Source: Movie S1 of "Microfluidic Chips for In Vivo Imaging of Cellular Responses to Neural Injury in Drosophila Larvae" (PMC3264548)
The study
The authors build microfluidic chips that hold living, unanaesthetised third-instar Drosophila larvae still, and use them to film how neurons respond to injury over different time scales.

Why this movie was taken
It tests whether fast calcium signals can be recorded during laser surgery in the short-term chip, which holds the larva by gentle mechanical pressure alone. Class IV sensory neurons, whose cell bodies and dendrites lie close to the cuticle, express the calcium sensor G-CaMP3.0 (ppk-Gal4 driver; brighter when calcium rises). A pulsed UV laser cuts a primary dendritic branch while imaging runs; the moment of the cut is not stated. Single view, spinning disc confocal, false colour: the bar at lower left gives relative intensity from blue (423, low) to red (1474, high). The printed clock runs from 0 to about 10.7 s. The frame rate is given as 5 per second in the caption but about 3 per second in the methods. No length scale is given. A companion movie shows a membrane GFP control.

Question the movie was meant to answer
Does the calcium signal in the neuron change when a dendrite is cut, and if so, where and how quickly?

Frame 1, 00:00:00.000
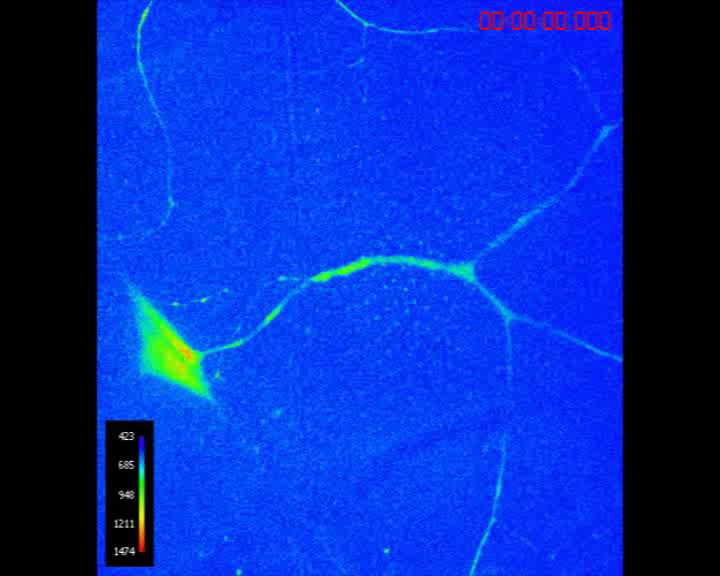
A class IV sensory neuron sits just beneath the cuticle of a living larva, sending a primary dendrite from its cell body to branch beneath the epidermis. Other work shows that these neurons are nociceptors, responding to harsh touch, noxious heat and short-wavelength light. Like other neurons, they pump calcium out of the cytoplasm or into the ER, holding it some ten-thousandfold below the fluid outside. That gradient is what a laser cut would exploit: calcium could pour through torn membrane, or depolarisation could open voltage-gated channels and carry the response to the soma and uncut branches. The timing and spread of the G-CaMP signal should help tell these apart, though the UV pulse might also excite the neuron directly.

For now the neuron looks intact and probably near rest. Its primary dendrite runs unbroken from the soma through two forks, with no flare inside the cell to mark a wound. G-CaMP is brightest in the soma, moderate along the thicker dendrite and faint in distal branches, a gradient that cell thickness and sensor amount could produce without any calcium difference. A faint patch of specks lies in the tissue beside the dendrite, before its first fork; it extends outside the neuron, so it is not neuronal calcium and could be stray laser light. A single frame cannot establish the resting calcium level, so this is the baseline for what follows.

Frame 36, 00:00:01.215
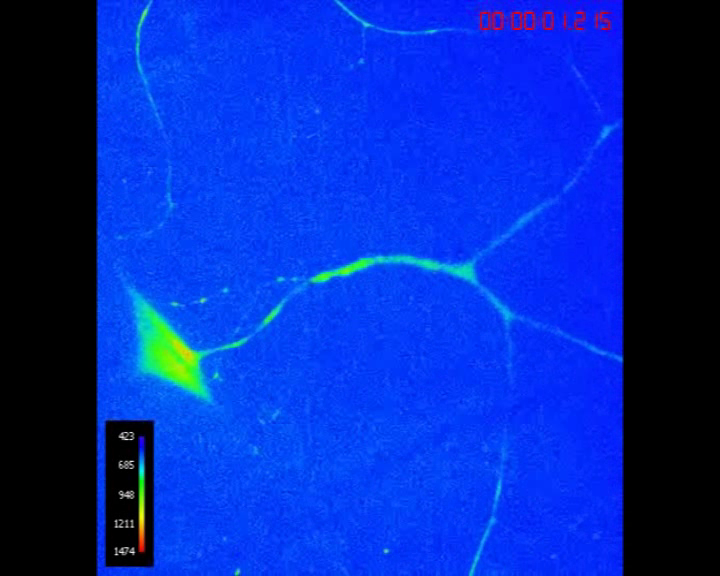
The neuron shows no calcium rise in these first 1.2 seconds, and no sign yet of a cut. The primary dendrite stays continuous from the soma through both forks, and neither soma nor branches brighten beyond frame-to-frame flicker. In other cells G-CaMP3 responds to calcium entry within a few tenths of a second. The clock advances in steps of about 0.2 s, so a sizeable, sustained rise should have shown. Entry and leak are therefore probably balanced by pumps, and neither the chip's pressure nor the imaging light is driving a visible new response, though a constant elevation would look the same. The soma fades by about 5% and the thin distal branches by more, which bleaching and a slight focus drift could explain without any fall in calcium.

The specks beside the dendrite are gone by about 0.4 s and leave no response in the neuron. The brighter stretches along the dendrite stay in place, which fits fixed differences in thickness, focus or sensor amount better than a travelling calcium wave. The larva is almost motionless too, so a later large, sudden brightening would be harder to blame on movement.

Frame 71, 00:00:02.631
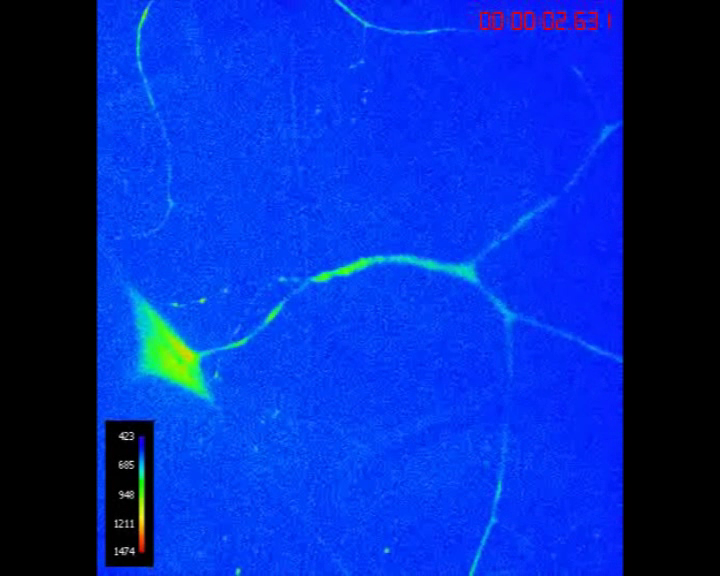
The neuron shows no calcium rise about 2.6 seconds in. G-CaMP in the soma, primary dendrite and branches drifts slowly down rather than up, by under a tenth in the soma so far, and the dendrite shows no break or swelling. A slow, one-way fade throughout the cell fits bleaching, with some focus drift in the thin distal branches, better than falling calcium.

Around 1.4 s a faint patch of specks appears beside the dendrite just before its first fork, where a similar patch lay at the start, and is gone by the next sample. It spreads into tissue beyond the neuron, so it is not neuronal calcium. Its return to the same small spot, while the rest of the field hardly changes, makes stray light from an aimed laser pulse the likeliest source, although the laser itself cannot be seen.

If that was a pulse, it neither severed the dendrite nor set off a detectable response in the next 1.2 seconds. This would suggest that brief light alone is a weak trigger here, and that a large rise may need torn membrane or a stronger exposure. In other class IV neurons, stray laser light likewise did not excite dendritic calcium, and a localised wound was thought necessary (PMC8390926).

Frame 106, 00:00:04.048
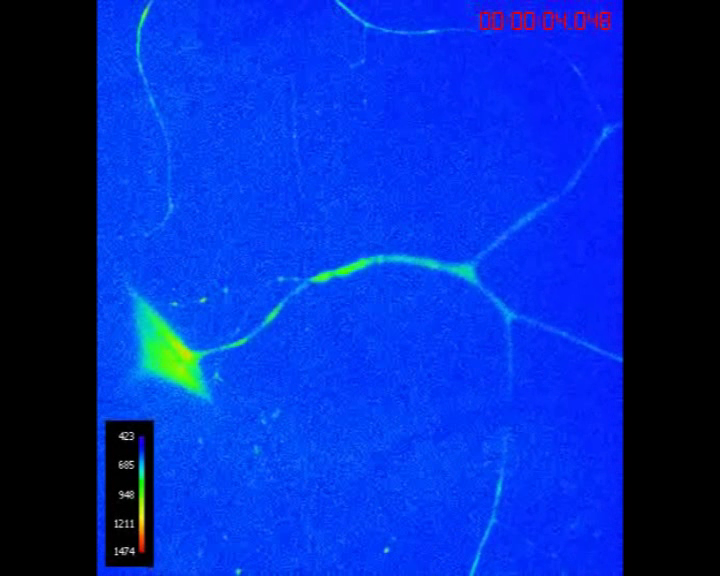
The neuron shows no calcium rise through about 4.0 s, even though the tissue beside its dendrite has probably been hit by another weak laser pulse. At 2.83 s the specks return beside the primary dendrite before its first fork, and they have largely gone 0.2 s later. They sit in the same small area as before, and some line up at a regular spacing, as expected if laser light reaches the camera through the spinning disc's pinholes.

Over the following 1.2 seconds the dendrite stays continuous, and neither it nor the soma shows a sustained rise in G-CaMP. The membrane probably remained sealed, or any calcium that entered was too little or too local for the sensor to report.

The soma and primary dendrite continue the slow fade they have shown from the start, now about a tenth below their first level, and several thin distal branches have lost more. Bleaching would dim every part of the cell at such a steady rate, and focus drift could add to the loss in thin branches, so this need not be a fall in calcium.

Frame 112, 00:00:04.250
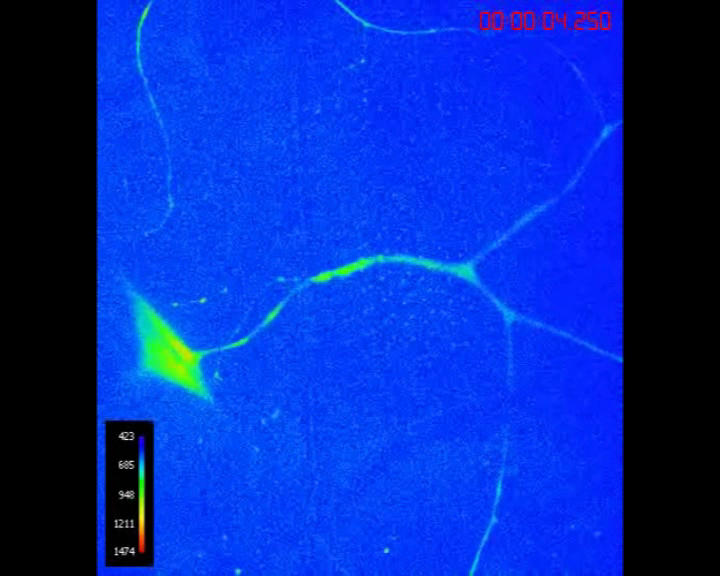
The neuron remains uncut and shows no calcium rise through about 4.25 s. Its primary dendrite runs unbroken from the soma to both forks, and G-CaMP in the soma, dendrite and branches does not rise beyond flicker, so no detectable calcium entry or propagated response has begun.

The specks are back beside the dendrite, in the same small area as at 0, 1.4 and 2.8 s, while tissue elsewhere changes little. Their fixed place and interval of about 1.4 s fit a regularly fired, low-energy laser aimed at or next to this stretch better than noise or image compression, though the laser itself is not recorded.

The neuron's silence after each earlier pulse then suggests that exposures this weak neither open the membrane nor excite the cell enough for G-CaMP3 to report. Apart from the slow fade, probably bleaching and slight focus drift, these seconds give a usable pre-injury baseline.

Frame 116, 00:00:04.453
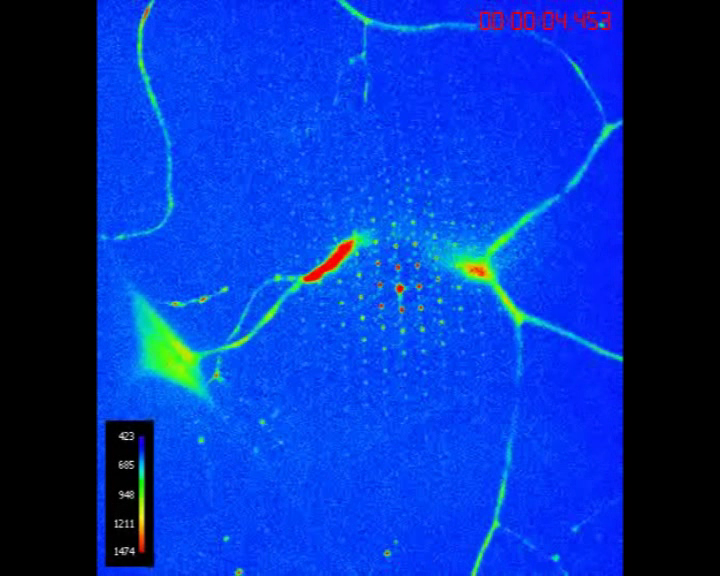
The laser has now cut the primary dendrite, and calcium has probably flooded both torn ends within 0.2 s. The stretch before the first fork is missing. G-CaMP saturates in the stump still joined to the soma and rises strongly at the severed fork, as expected if calcium enters through torn membrane. A lattice of bright dots, probably laser flash seen through the spinning disc's pinholes, is centred about a third of a soma length to one side of where the dendrite ran, and the stump now bends away from that centre. The laser probably tore the dendrite by an expanding bubble, rather than simply slicing it, and haze at the tips may be leaking cytoplasm. In other class IV neurons, bubble-forming 'explosion' shots beside a dendrite raised calcium even without a cut (PMC11379402), so the tear need not be the only source.

Uncut branches beyond the fork and elsewhere in the field also brighten. Calcium could not diffuse that far so quickly, so depolarisation opening voltage-gated channels is plausible. However, fine twigs sharpen while the soma stays level, and nearby branches shift slightly, so a focus change probably contributes.

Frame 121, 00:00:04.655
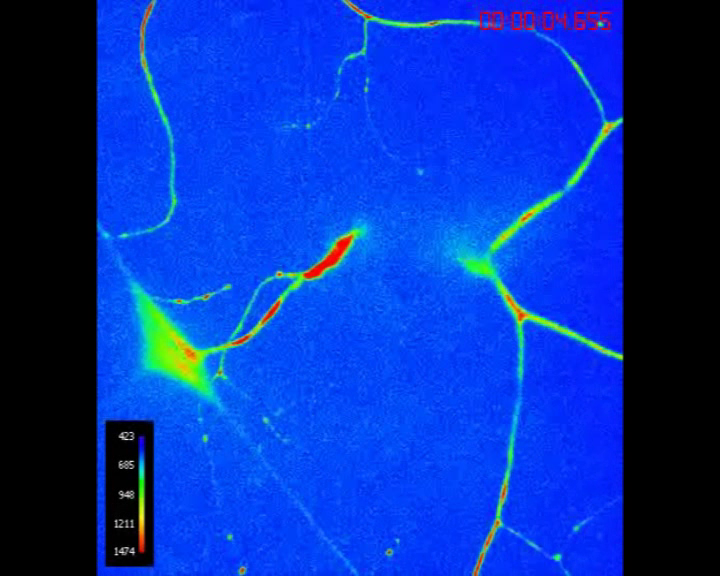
The calcium rise is now spreading through both halves of the severed arbor, within about 0.2 s of the first visible break. G-CaMP climbs along the dendrite between the saturated stump and the soma, and more modestly in the soma near its base. It also climbs along both branches beyond the cut and in dendrites farther away. Calcium diffuses too slowly to cover these distances, so depolarisation opening voltage-gated channels is the likelier carrier. The detached branches have lost their main route to the soma, so they probably respond through their own channels.

Fine processes sharpen too, so refocusing still contributes, but the broad gain along thick branches is harder to explain that way.

The torn fork itself dims while the next branch point brightens. G-CaMP3 usually decays more slowly than this, so leaking sensor or local displacement is likelier than calcium clearance; haze persists at both ends. The dot lattice vanished at once, supporting a brief laser flash.

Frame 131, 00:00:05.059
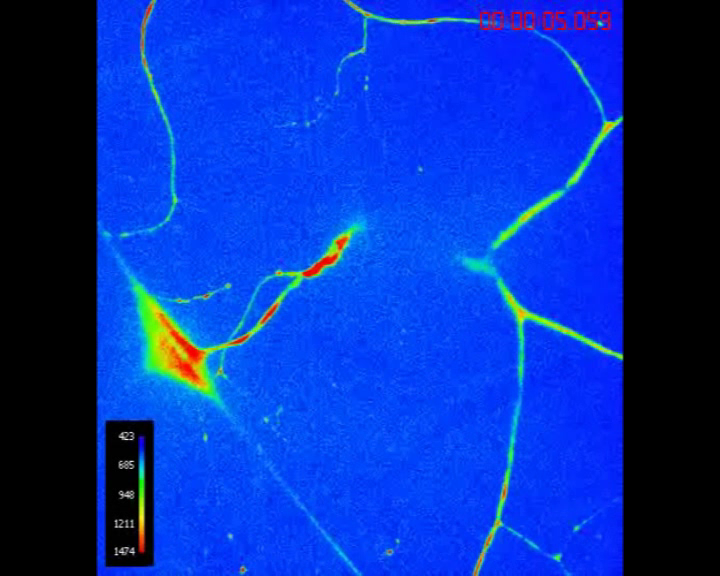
The soma is now loading with calcium, lagging the torn dendrite by a few tenths of a second. Within 0.4 s, G-CaMP climbs step by step from the dendrite's base across much of the cell body, reaching the top of the scale in two streaks. Calcium diffusing in from the dendrite could feed the nearest part, but the breadth of the rise fits added entry through the soma's own voltage-gated channels. In other class IV neurons a calcium wave crosses the soma from the base of a cut neurite and depends on L- and T-type channels, with no sign of ER release (PMC11379402). The lag may reflect the soma's larger volume per unit of membrane, plus the sensor's own delay.

A straight, unbranched process leaving the soma brightens at the same time, peaking near 4.9 s. It may be the axon responding, although fine twigs nearby fade, so a focus shift may exaggerate its gain and the soma's.

The other branches have already peaked. Most thick detached branches are about a tenth dimmer by 5.06 s, and one dendrite elsewhere has lost a third, which fits a brief depolarisation. The torn fork keeps fading, the stump narrows and loses signal near its tip, and the haze disperses. Escaping sensor or local collapse could explain this; the frames do not show whether the membrane has resealed.

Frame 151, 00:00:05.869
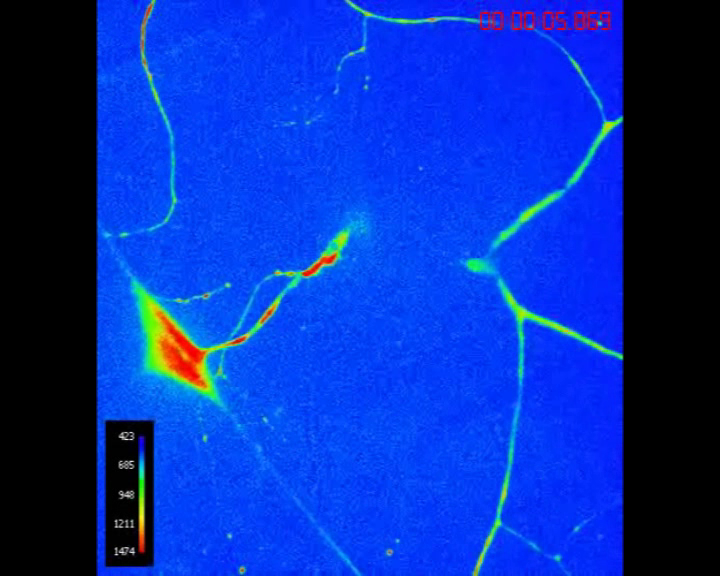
The soma finishes filling with calcium while the branches recover. G-CaMP climbs through most of the cell body until about 5.5 s, to over twice its pre-injury level, then gains little, though the top of the scale may hide further increase. Over the same 0.8 s the branches drop clearly: two thick detached branches and a dendrite elsewhere lose roughly a third of their signal, others less, and the fall is slowing by the end. This split fits a brief depolarisation that has ended: thin processes, with more membrane per volume, can pump calcium out faster, while the soma still receives it from the dendrite or through its own channels. A focus change could contribute to the dimming.

The stump dims from its tip backward, leaving its saturated stretch nearer the soma, as haze disperses beyond the tip. Lost sensor or falling calcium could explain this.

The torn fork no longer fades, as I last reported: its diffuse end gathers into a compact, brighter bulb. The membrane is probably rounding up and perhaps resealing, but displacement into focus could look similar.

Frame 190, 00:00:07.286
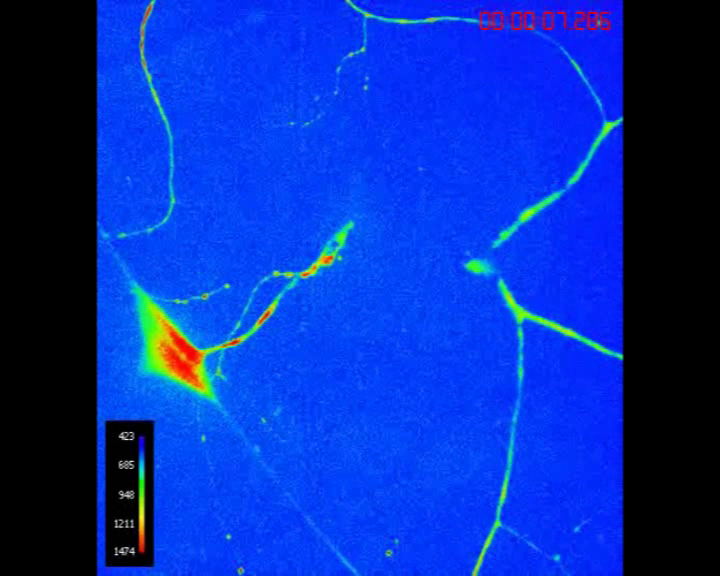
The soma passes its calcium peak. G-CaMP holds near the top of the scale until about 6.5 s, then the saturated area shrinks, by about a fifth at 7.3 s, while the soma as a whole has lost under a tenth. Extrusion and ER uptake have probably begun to outpace entry, but bleaching and a slight focus change could contribute. Loss this slow, compared with the sensor's usual decay after a brief rise, suggests that some calcium is still entering or that the pumps are heavily loaded.

The stump recovers earlier and more clearly: its long saturated stretch shrinks and breaks into beads, while the haze beyond its tip nearly vanishes. That fits reduced leakage and perhaps resealing, though lost sensor would also dim it. A pale pocket widens near the tip and a small bead appears beside it after 5.9 s, perhaps a bleb, suggesting swelling or cytoskeletal damage.

Across the cut, the bulb's links to both detached branches become faint. It may be pinching off, or the bridges may have become too thin to see. The branches stay intact and level off at several times their pre-injury signal, but the short segment leading to the second fork starts to brighten again from about 6.9 s.

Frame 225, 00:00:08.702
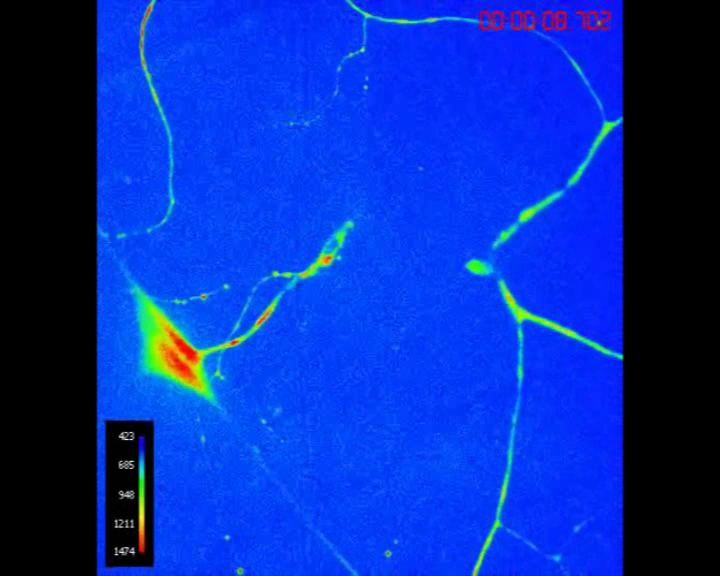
The soma is now clearly past its calcium peak and is clearing calcium slowly. It loses about a tenth of its G-CaMP signal over these 1.4 seconds, and the area at the top of the scale roughly halves, leaving two narrower streaks beside a paler band. Pumps and ER uptake probably now outpace entry, yet the decline is slower than the sensor's own decay after a brief rise, so residual influx or overloaded clearance remains likely. Bleaching at the pre-injury rate could account for part of the fall.

The stump dims more modestly, and its beads and pale pocket stay in place. That persistence points to lasting structural damage, perhaps a vacuole or split cytoplasm, rather than a moving calcium signal.

Across the cut, the bulb draws in its diffuse tail and becomes brighter, smoother and more compact, which fits membrane rounding up and perhaps sealing. The segment between the bulb and the second fork also goes on brightening, while the branches farther out stay level. Renewed calcium entry near the wound would be local in this way, but cytoplasm gathering there or the tissue settling back into focus could look the same. The detached branches have not fragmented.

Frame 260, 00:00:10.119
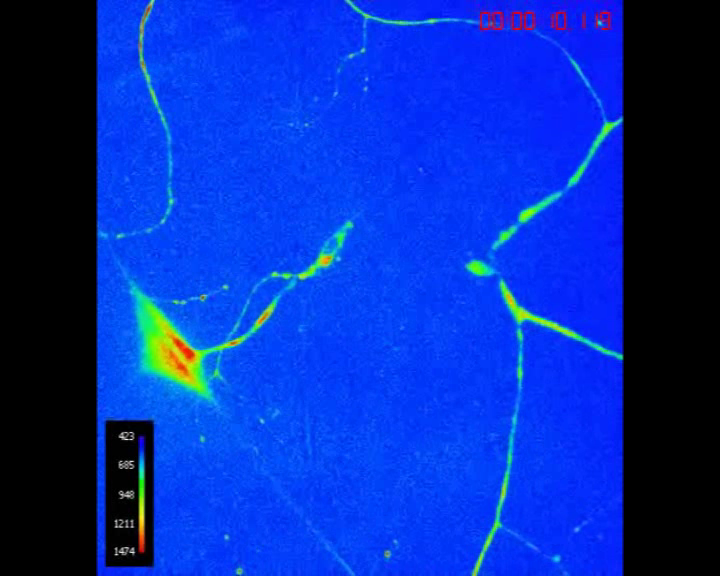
The soma goes on clearing calcium slowly, and about 5.7 seconds after the cut it is still about 1.6 times its pre-injury level. The saturated part of the G-CaMP signal shrinks gradually, without a new rise. It lasts longest beside the base of the cut dendrite, which fits continued supply from the stump, though a thicker or better-focused part of the soma would look the same. Fine twigs and the straight process fade too, so focus drift or bleaching may account for some of the decline.

The stump's hottest bead dims, but its beads and pale pocket stay fixed, supporting lasting structural damage. No fresh haze appears at its tip, so large-scale leakage has probably stopped, although a small leak could persist unseen.

The segment between the bulb and the second fork keeps brightening, now close to its level just after the cut, while the outer detached branches stay level. The opposite trends on the two sides of the wound argue against bleaching alone and fit slow calcium entry near the detached end, or gathering cytoplasm or refocusing there. The detached branches hold together without the soma, so this early response includes no visible degeneration.

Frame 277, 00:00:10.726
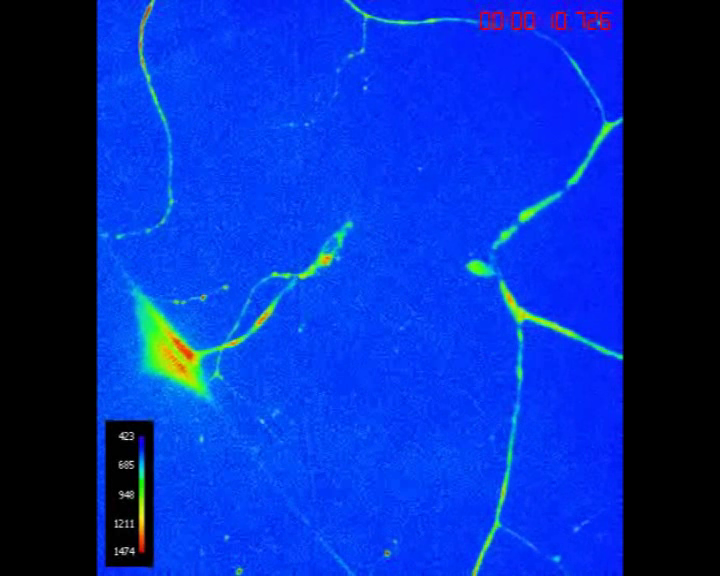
The soma is still clearing calcium when the movie ends, about 6.3 seconds after the cut. Both hot streaks slip just below the top of the G-CaMP scale, the one beside the dendrite's base remaining the brighter, and the soma is still about 1.5 times its pre-injury level. The stump and outer detached branches do not visibly change, and the segment next to the bulb stays bright, so sealing remains unproven and no fragmentation has begun. A faint trace still lies between the bulb and the nearest detached branch, so my suggestion that the bulb was pinching off is weakened.

Overall, the signal rose at both torn ends and in some distant branches within about 0.2 s, then in the soma over the next second, where it lasted for seconds. This favours wound entry plus an electrically spread response. In the companion membrane GFP neuron, dendrites do not brighten after a cut, which supports calcium in the branches, but the soma swings into focus and gains about 60%, most of it by the first sample. The G-CaMP soma instead stays level at first and then more than doubles over a second, so focus probably adds to the rise without explaining all of it.

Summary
A class IV neuron keeps cytoplasmic calcium low by pumping, so torn membrane or opened calcium channels can raise it quickly. From 0 to 4.25 s the neuron showed no rise, only a slow fade, with its primary dendrite intact. Faint specks of light at the target about every 1.4 s were probably weak laser pulses, and the neuron did not respond to them. Between 4.250 and 4.453 s the dendrite was severed just before its first fork, probably by a laser-made bubble. By 4.453 s G-CaMP had saturated in the stump and risen in the detached fork and some distant branches. Most branches peaked by 4.655 to 4.857 s, on both sides of the cut, probably through depolarisation and voltage-gated calcium entry as well as wound influx, then fell to a raised plateau by about 6 s. The soma lagged, climbing until about 5.5 s, holding near the top of the scale until about 6.5 s, then declining slowly. The stump lost signal from its tip and kept beads and a pale pocket, while the torn fork rounded into a bulb. The segment beyond the bulb brightened again from about 6.9 s. At 10.7 s the soma was still elevated and the detached branches had not clearly fragmented.

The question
The movie largely answers this. G-CaMP signal clearly changes with the cut. Compare 4.250 s, intact and at baseline, with 4.453 s, when both torn ends are bright: the rise takes about 0.2 s or less. At 4.655 s it spans both halves of the arbor, and frames from 5.059 to 6.5 s show the slower soma response. In the membrane GFP movie no dendrite brightens after the cut, so the several-fold rise in stump and branches is probably calcium, although fine twigs here sharpened at the same moment. The soma is less certain in size: the control soma gains about 60% simply by moving into focus, almost all within two samples, whereas the G-CaMP soma starts level and then rises to about 2.3 times baseline. That is one control cell, cut in a different place. Saturation hides peak size, and the sampling cannot resolve the order of spread. Nothing here identifies the entry route; in other class IV neurons L- and T-type channels carry much of the response (PMC11379402).

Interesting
1. A dendrite on the soma side, away from the cut, brightened strongly by 4.655 s, before most of the soma. Its signal may have spread electrically through the soma, whose larger volume fills later; in other class IV neurons, dendrites on opposite sides of the soma also rise within 0.1 s of each other (PMC8390926). Moderate confidence, because focus changed and its connection to the soma is only suggested. Test with faster volumetric imaging, a calcium-insensitive reference, and voltage-gated calcium channel knockdown.

2. The detached branches stayed above baseline for 6 s, and the segment next to the bulb brightened again while branches farther out stayed level. Continuing leak near the wound could do this, perhaps an early step toward degeneration. Moderate confidence in the local rise, low in its cause; gathering cytoplasm or refocusing may explain it. Test with ratiometric imaging over hours, with extracellular calcium lowered in a fillet preparation.

3. The stump held a pocket and beads, one of them budding from its side, and the branch leading from the fork grew more uneven by 10.7 s. Calcium-driven cytoskeletal breakdown or osmotic swelling could cause this. I am confident of the stump's shape, but less so of the branch or of any cause. Test with membrane and microtubule markers, a calpain inhibitor, and dye exclusion for resealing.

